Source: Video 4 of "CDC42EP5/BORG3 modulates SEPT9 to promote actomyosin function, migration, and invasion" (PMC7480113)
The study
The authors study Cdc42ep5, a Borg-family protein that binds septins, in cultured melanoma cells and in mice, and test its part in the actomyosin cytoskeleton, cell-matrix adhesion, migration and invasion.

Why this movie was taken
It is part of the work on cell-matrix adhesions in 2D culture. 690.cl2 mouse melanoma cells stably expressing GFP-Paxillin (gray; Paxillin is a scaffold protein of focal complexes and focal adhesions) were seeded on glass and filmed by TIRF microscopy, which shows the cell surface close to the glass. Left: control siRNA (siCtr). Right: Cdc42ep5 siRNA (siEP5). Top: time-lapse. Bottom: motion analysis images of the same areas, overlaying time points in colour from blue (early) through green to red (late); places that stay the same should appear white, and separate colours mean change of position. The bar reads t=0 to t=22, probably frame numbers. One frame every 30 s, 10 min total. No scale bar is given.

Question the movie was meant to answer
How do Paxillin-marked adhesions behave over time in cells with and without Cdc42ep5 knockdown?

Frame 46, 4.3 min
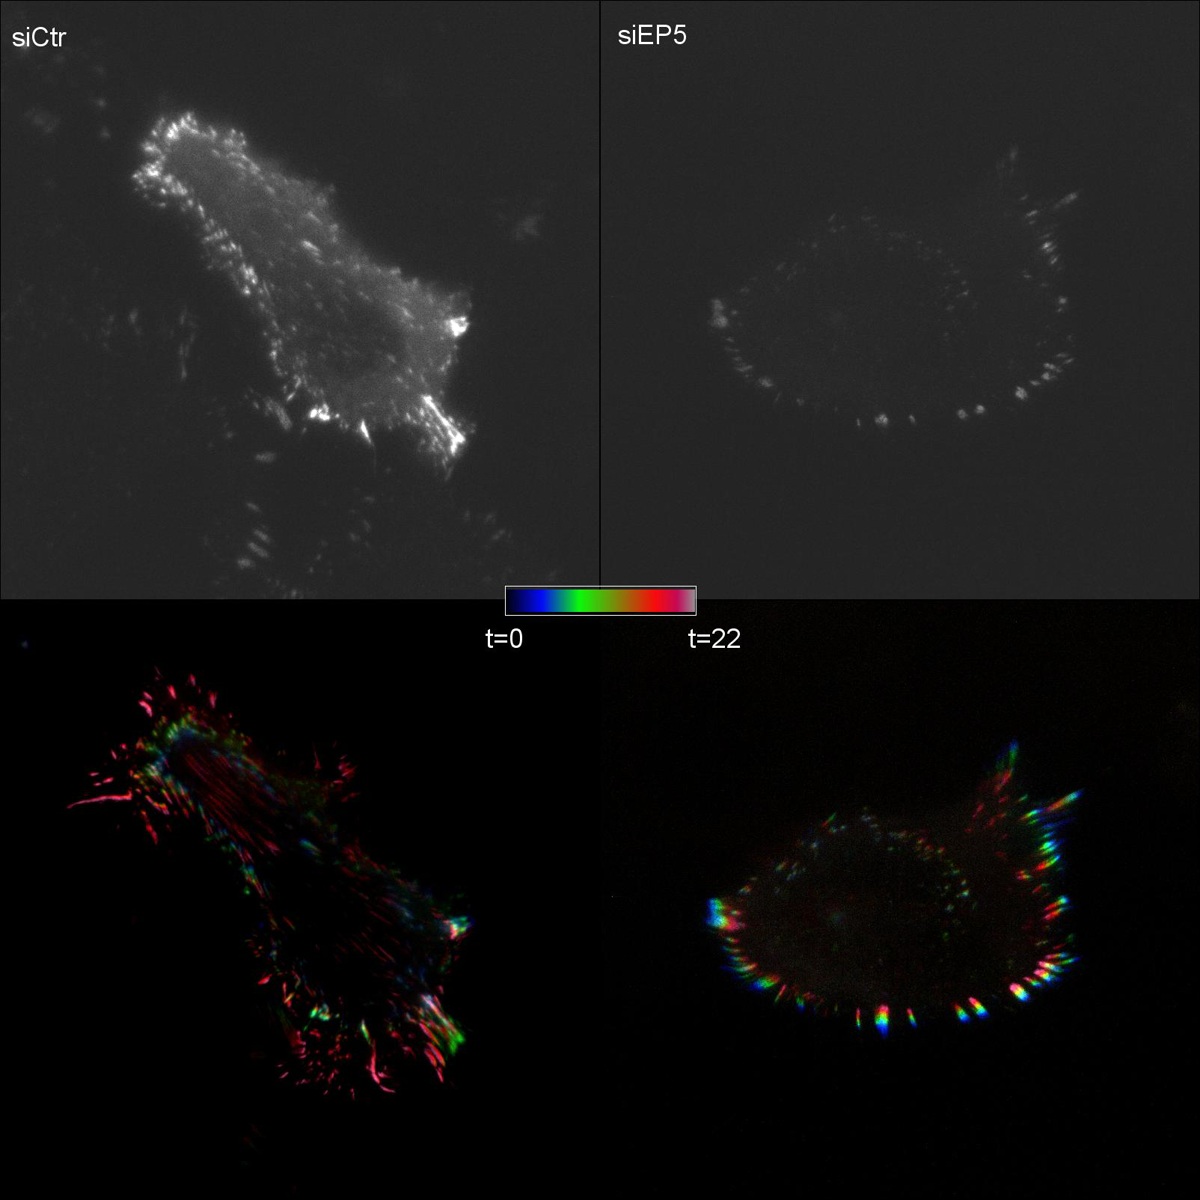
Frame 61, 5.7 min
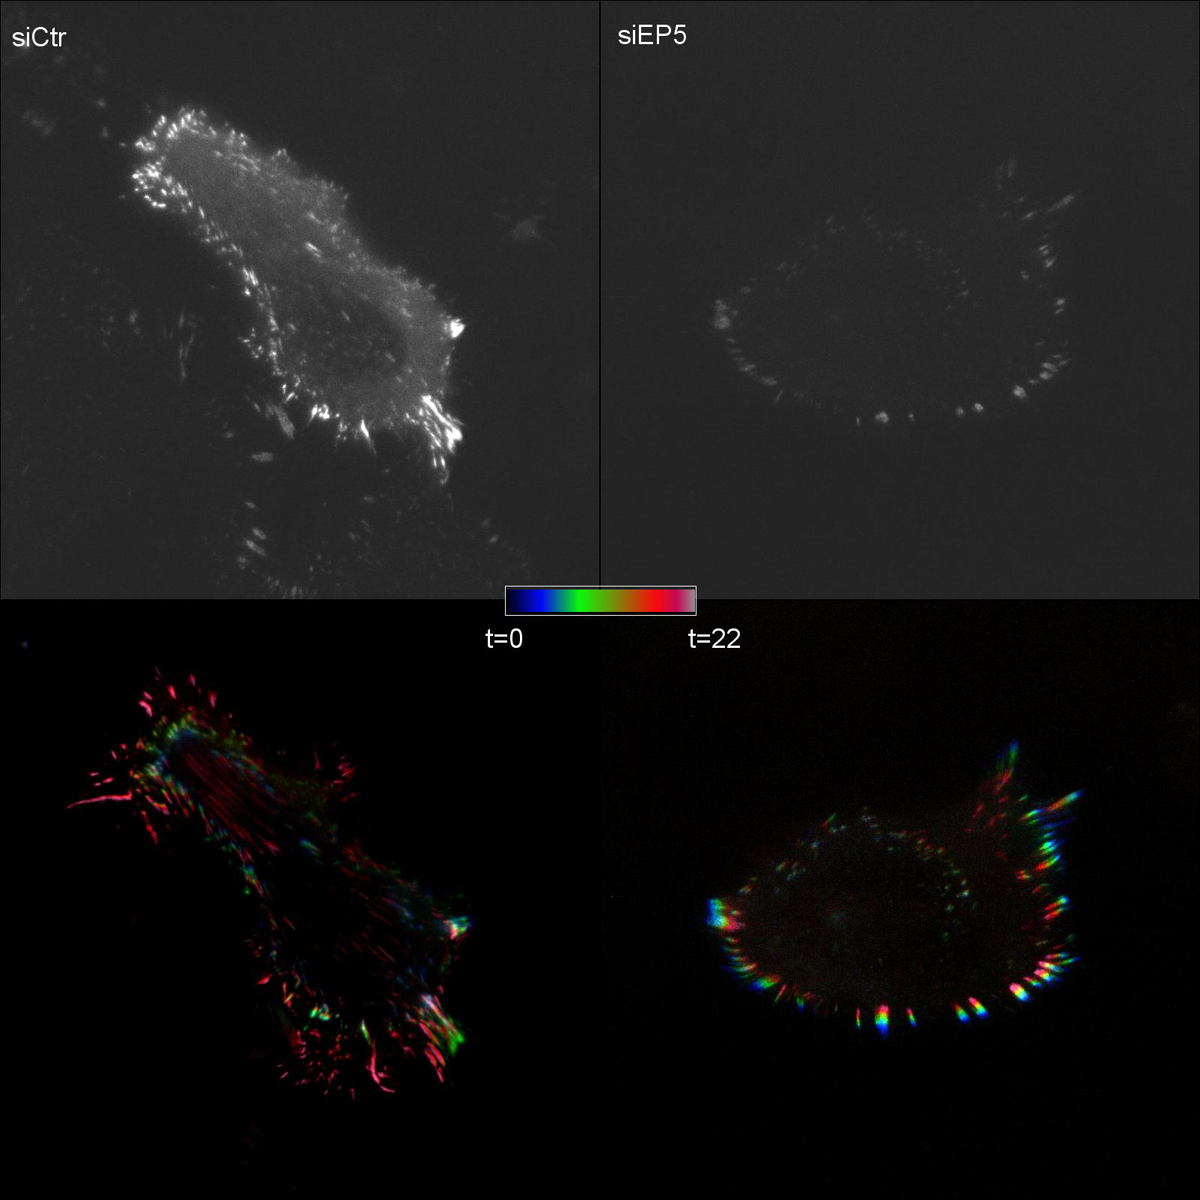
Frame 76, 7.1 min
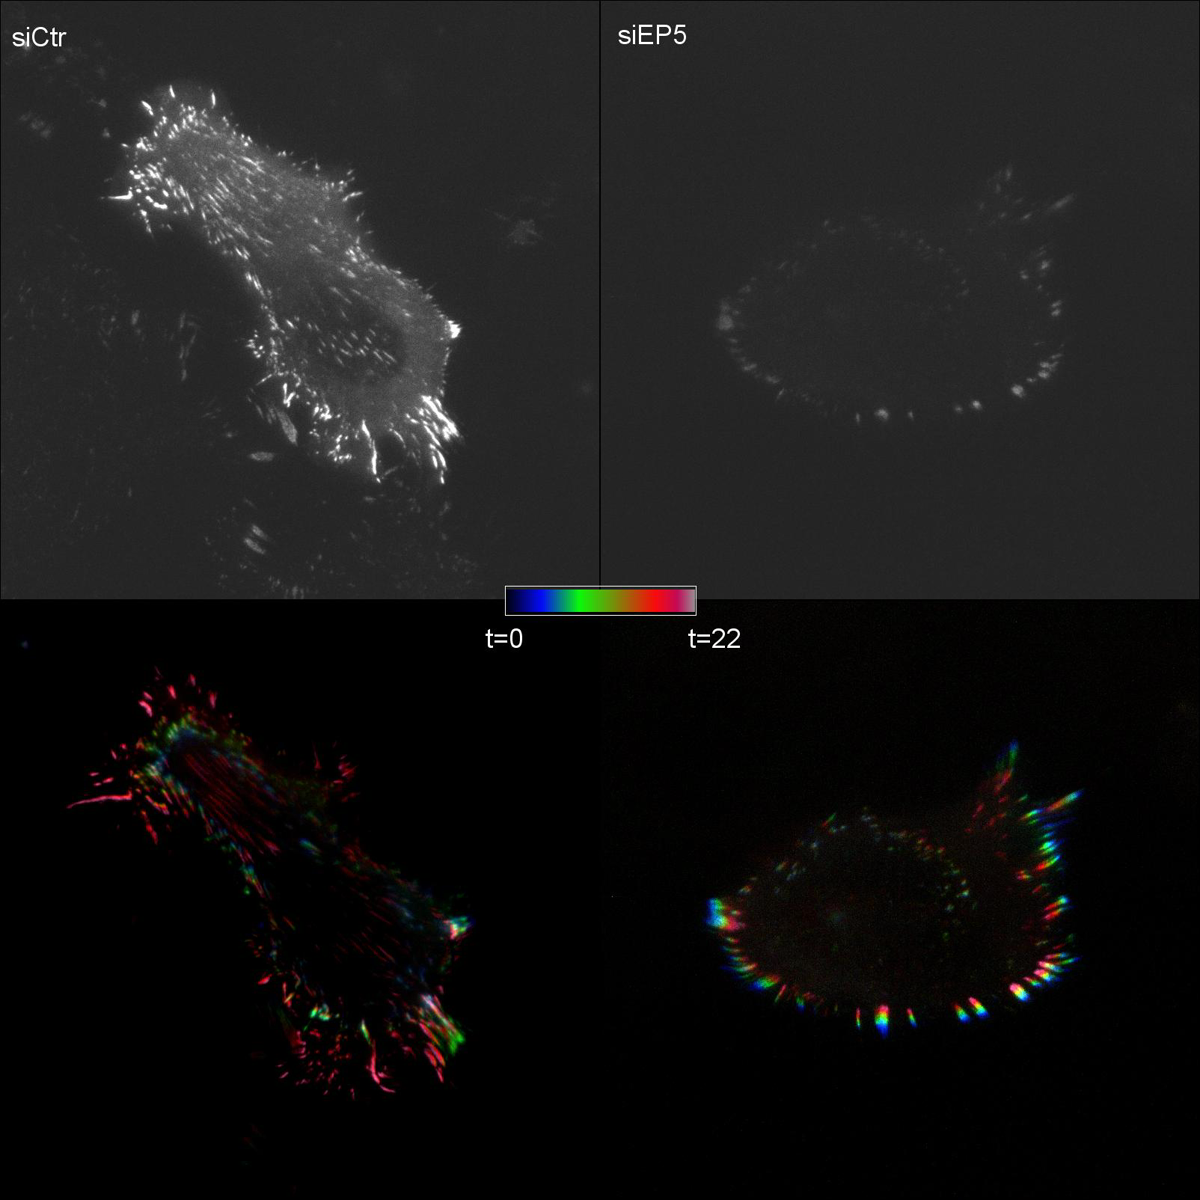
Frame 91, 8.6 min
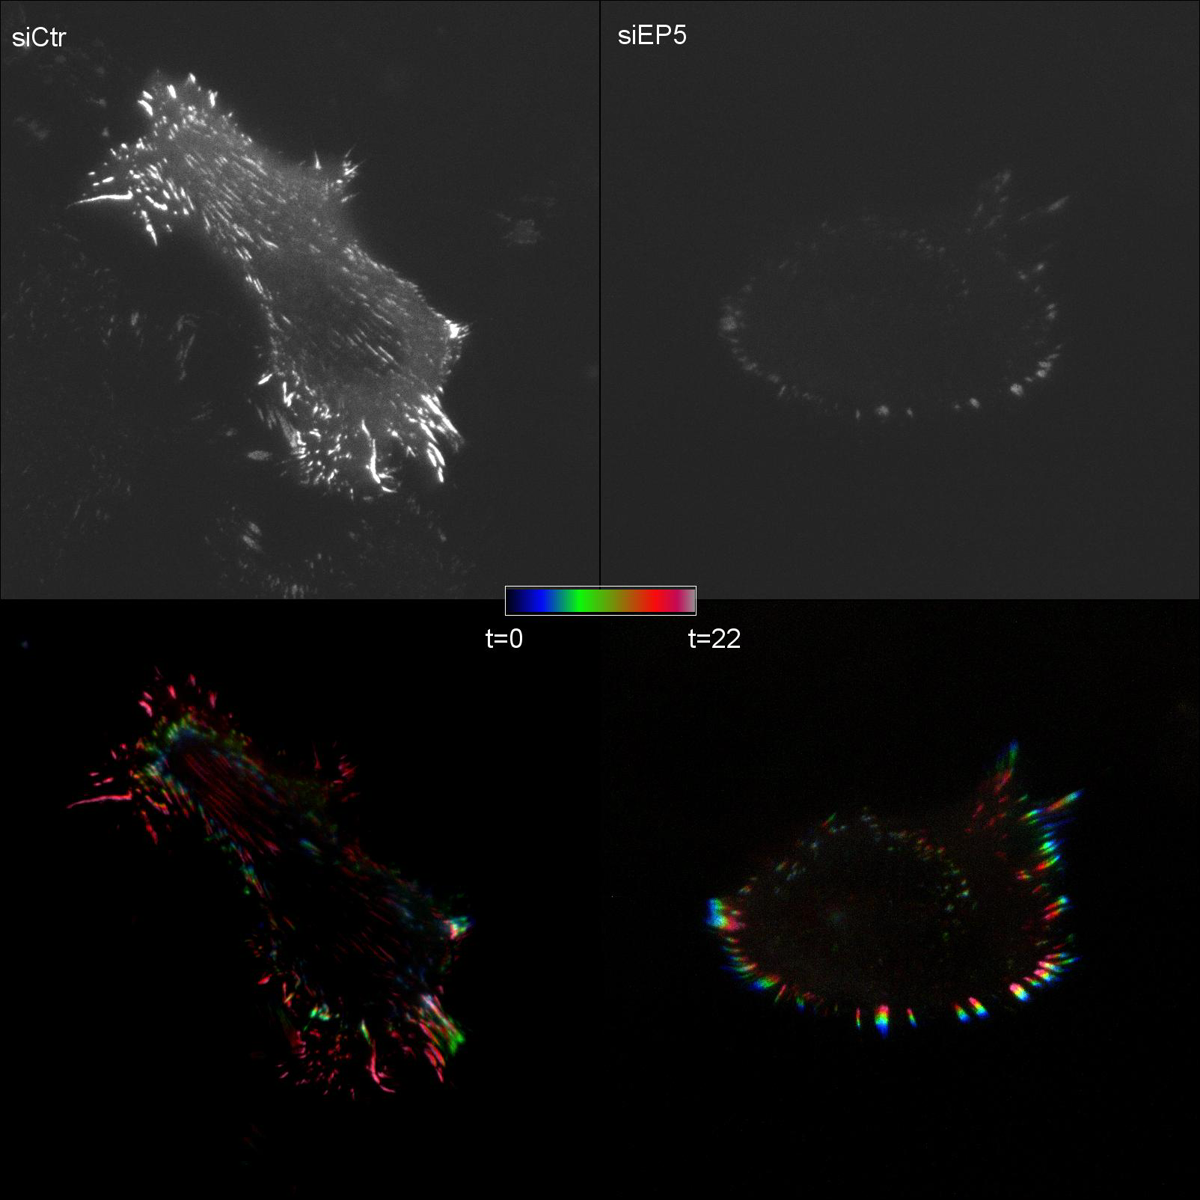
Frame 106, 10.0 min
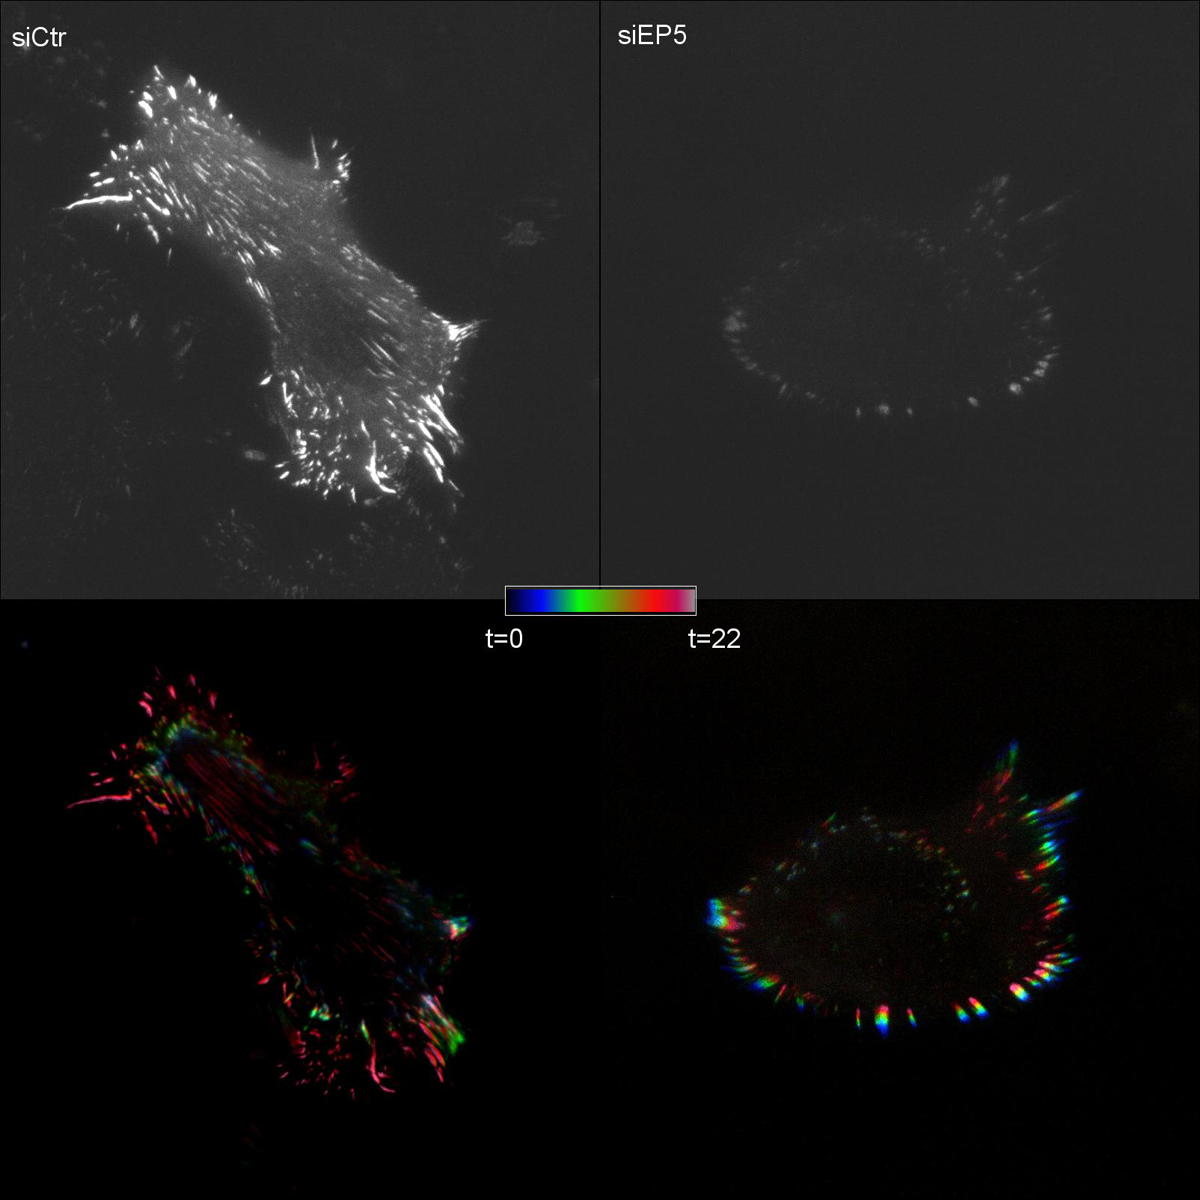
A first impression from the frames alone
Cell-wide, near-synchronous switch that builds many parallel Paxillin streaks under the control cell. Seen: before about 6.3 min the underside carries faint, scattered marks. By 6.9-7.1 min many short parallel streaks lie under the arm and body, spikes appear beyond the arm tip, and the lower-margin spike lengthens. Sites far apart change within one or two acquisitions, and the streaks persist and lengthen to 10 min. Known: myosin II tension can reinforce integrin adhesions along actin bundles. Inference: a shared trigger, such as a Rho/contractility pulse, a calcium or membrane-tension event, or ventral membrane settling that brings pre-existing bundles within integrin reach, fits better than independent maturation at each site. The knockdown cell shows no equivalent event, but one cell cannot show that the event depends on Cdc42ep5.

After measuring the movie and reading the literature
Many adhesions switch on together under one cell
In one control melanoma cell, many new Paxillin streaks started within about one minute at two places far apart on its underside, as the cell began to spread faster; the cause is not known.

The first reader saw something real, in one cell. Between 6.5 and 7.5 min the underside of the control cell gains many short parallel Paxillin streaks, under the arm and under the nucleus, in the same two images. The movie has only 22 true images, so the timing is good to 30 s. New peaks number 21 and 16 in those images against about 5 before. When every image is brought to the same sharpness the burst remains, 23 and 14 against 1-7, and a rise is present at all six thresholds. The diffuse signal between streaks rises only 4-11%, which argues against the membrane simply settling.

Several results narrow the claim. It is not one clean switch: births stay higher afterwards and a second burst comes at u18. Only 4 of 15 new objects under the nucleus are still there 1.5 min later, against 7 of 10 under the arm. Tips and margin change over minutes. A dim neighbour gains marks shortly after, and this too survives sharpness matching, so an influence from outside the cell is a serious rival. Blurred bulges on the flank stop about two minutes before the burst, so the earlier idea that the burst marks the end of blebbing is dropped.

What does coincide is faster spreading: net area growth roughly triples from about 6 min, with spikes on the upper side just before the streaks, although the cell had also grown fast earlier without such a burst. Under the nucleus, the future streaks sit on marks that were already faintly there; under the arm this could not be shown. The best reading is a change of state towards spreading and adhesion building, about 50%. The cause is untested: no actin, myosin, Rho, calcium or membrane marker was filmed. Local RhoA activation elsewhere did not add adhesions, and ventral actin waves are too slow.

The paper shows this cell as a colour-time projection (Fig. 3F), where late streaks are visible, but comments on the static adhesions of the knockdown only; Fig. S3 holds no Paxillin time course. The nearest known result is the sharp whole-cell phase change of spreading fibroblasts (PMC2581916). What is left as new is the timing and place of the inner streaks, in one cell. The knockdown cell shows no burst, but with one cell each nothing follows about Cdc42ep5. Faster imaging of several cells, with membrane, actin and myosin markers, would decide.

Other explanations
1. Trigger from outside the cell (handling, temperature, light), about 20%, raised. For: a dim neighbour's texture rises 0.46, 0.55, 0.79 at u14-u16 and a second tile 0.49 to 0.65 at u15, after sharpness matching, so this is not just focus. Against: older adhesions of the lower neighbour keep steady numbers (11 to 15); the knockdown cell is another field and cannot test it.
2. Rho/myosin tension pulse alone, about 10%. For: tension is known to aid maturation. Against: local RhoA activation raised force without changing adhesion number; the cell spreads. Needs myosin or Rho imaging: not possible here.
3. Ventral membrane settling, about 10%. For: diffuse signal up about 11% (arm) and 4% (nucleus). Against: streaks rise from near zero. Needs a membrane marker; cytosolic Paxillin is only a stand-in.
4. Focus or TIRF change as whole cause, about 5%. For: sharpness steps up at u15 (1.10 to 1.34) and old adhesions gain about 4-9%. Against: burst begins at u14 without sharpening and survives matching.
5. Travelling adhesive actin wave, about 3%. Against: published mean 1.6 um/min; sites about 36 um apart (rough scale from Fig. 3F) start together; no clear sweep.

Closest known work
Nearest: PMC2581916 (passages read): spreading fibroblasts pass by sharp whole-cell transitions from blebbing to continuous protrusion to contraction with stable adhesions. Same: a whole-cell change of edge behaviour. Differs: freshly plated isotropic cells, edge motion and VASP. Left as new: the burst of inner Paxillin streaks in two distant regions of an already elongated cell, and its two-minute delay after the bulges stop (1 cell).
PMC3396643 (passages read): coordinated recovery of lamellipodia and focal complexes after blebbistatin washout; some bundles arise in the cell interior. Differs: drug-triggered.
PMC3460167 (passages read): ATP gives many GFP-paxillin aggregates within 100 s. Differs: added agonist, peripheral, membrane protrusions.
PMC3206032 (passages read): slow adhesive ventral waves with paxillin.
PMC5477492 (passages read): RhoA activation without new adhesions.
PMC4686977 (search opening only): light alters contractility.

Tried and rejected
Claims withdrawn after checking: that the burst comes at the end of blebbing (bulges end near u9), and that streaks in general follow pre-existing tracks (holds under the nucleus, not the arm).
Rejected as whole causes: repeated frames; bleaching or display scaling, background nearly flat; focus, by re-blurring and matched sharpness; travelling wave. Saturated pixels in the control panel rise from 57 to 1281, so brightness of edge adhesions was not used. Drift estimates from changing neighbours are rough. Windowed correlation for sliding of nuclear streaks was uninformative. Frames 1-10 are out of focus; the sharpness-matched count starts at u5.

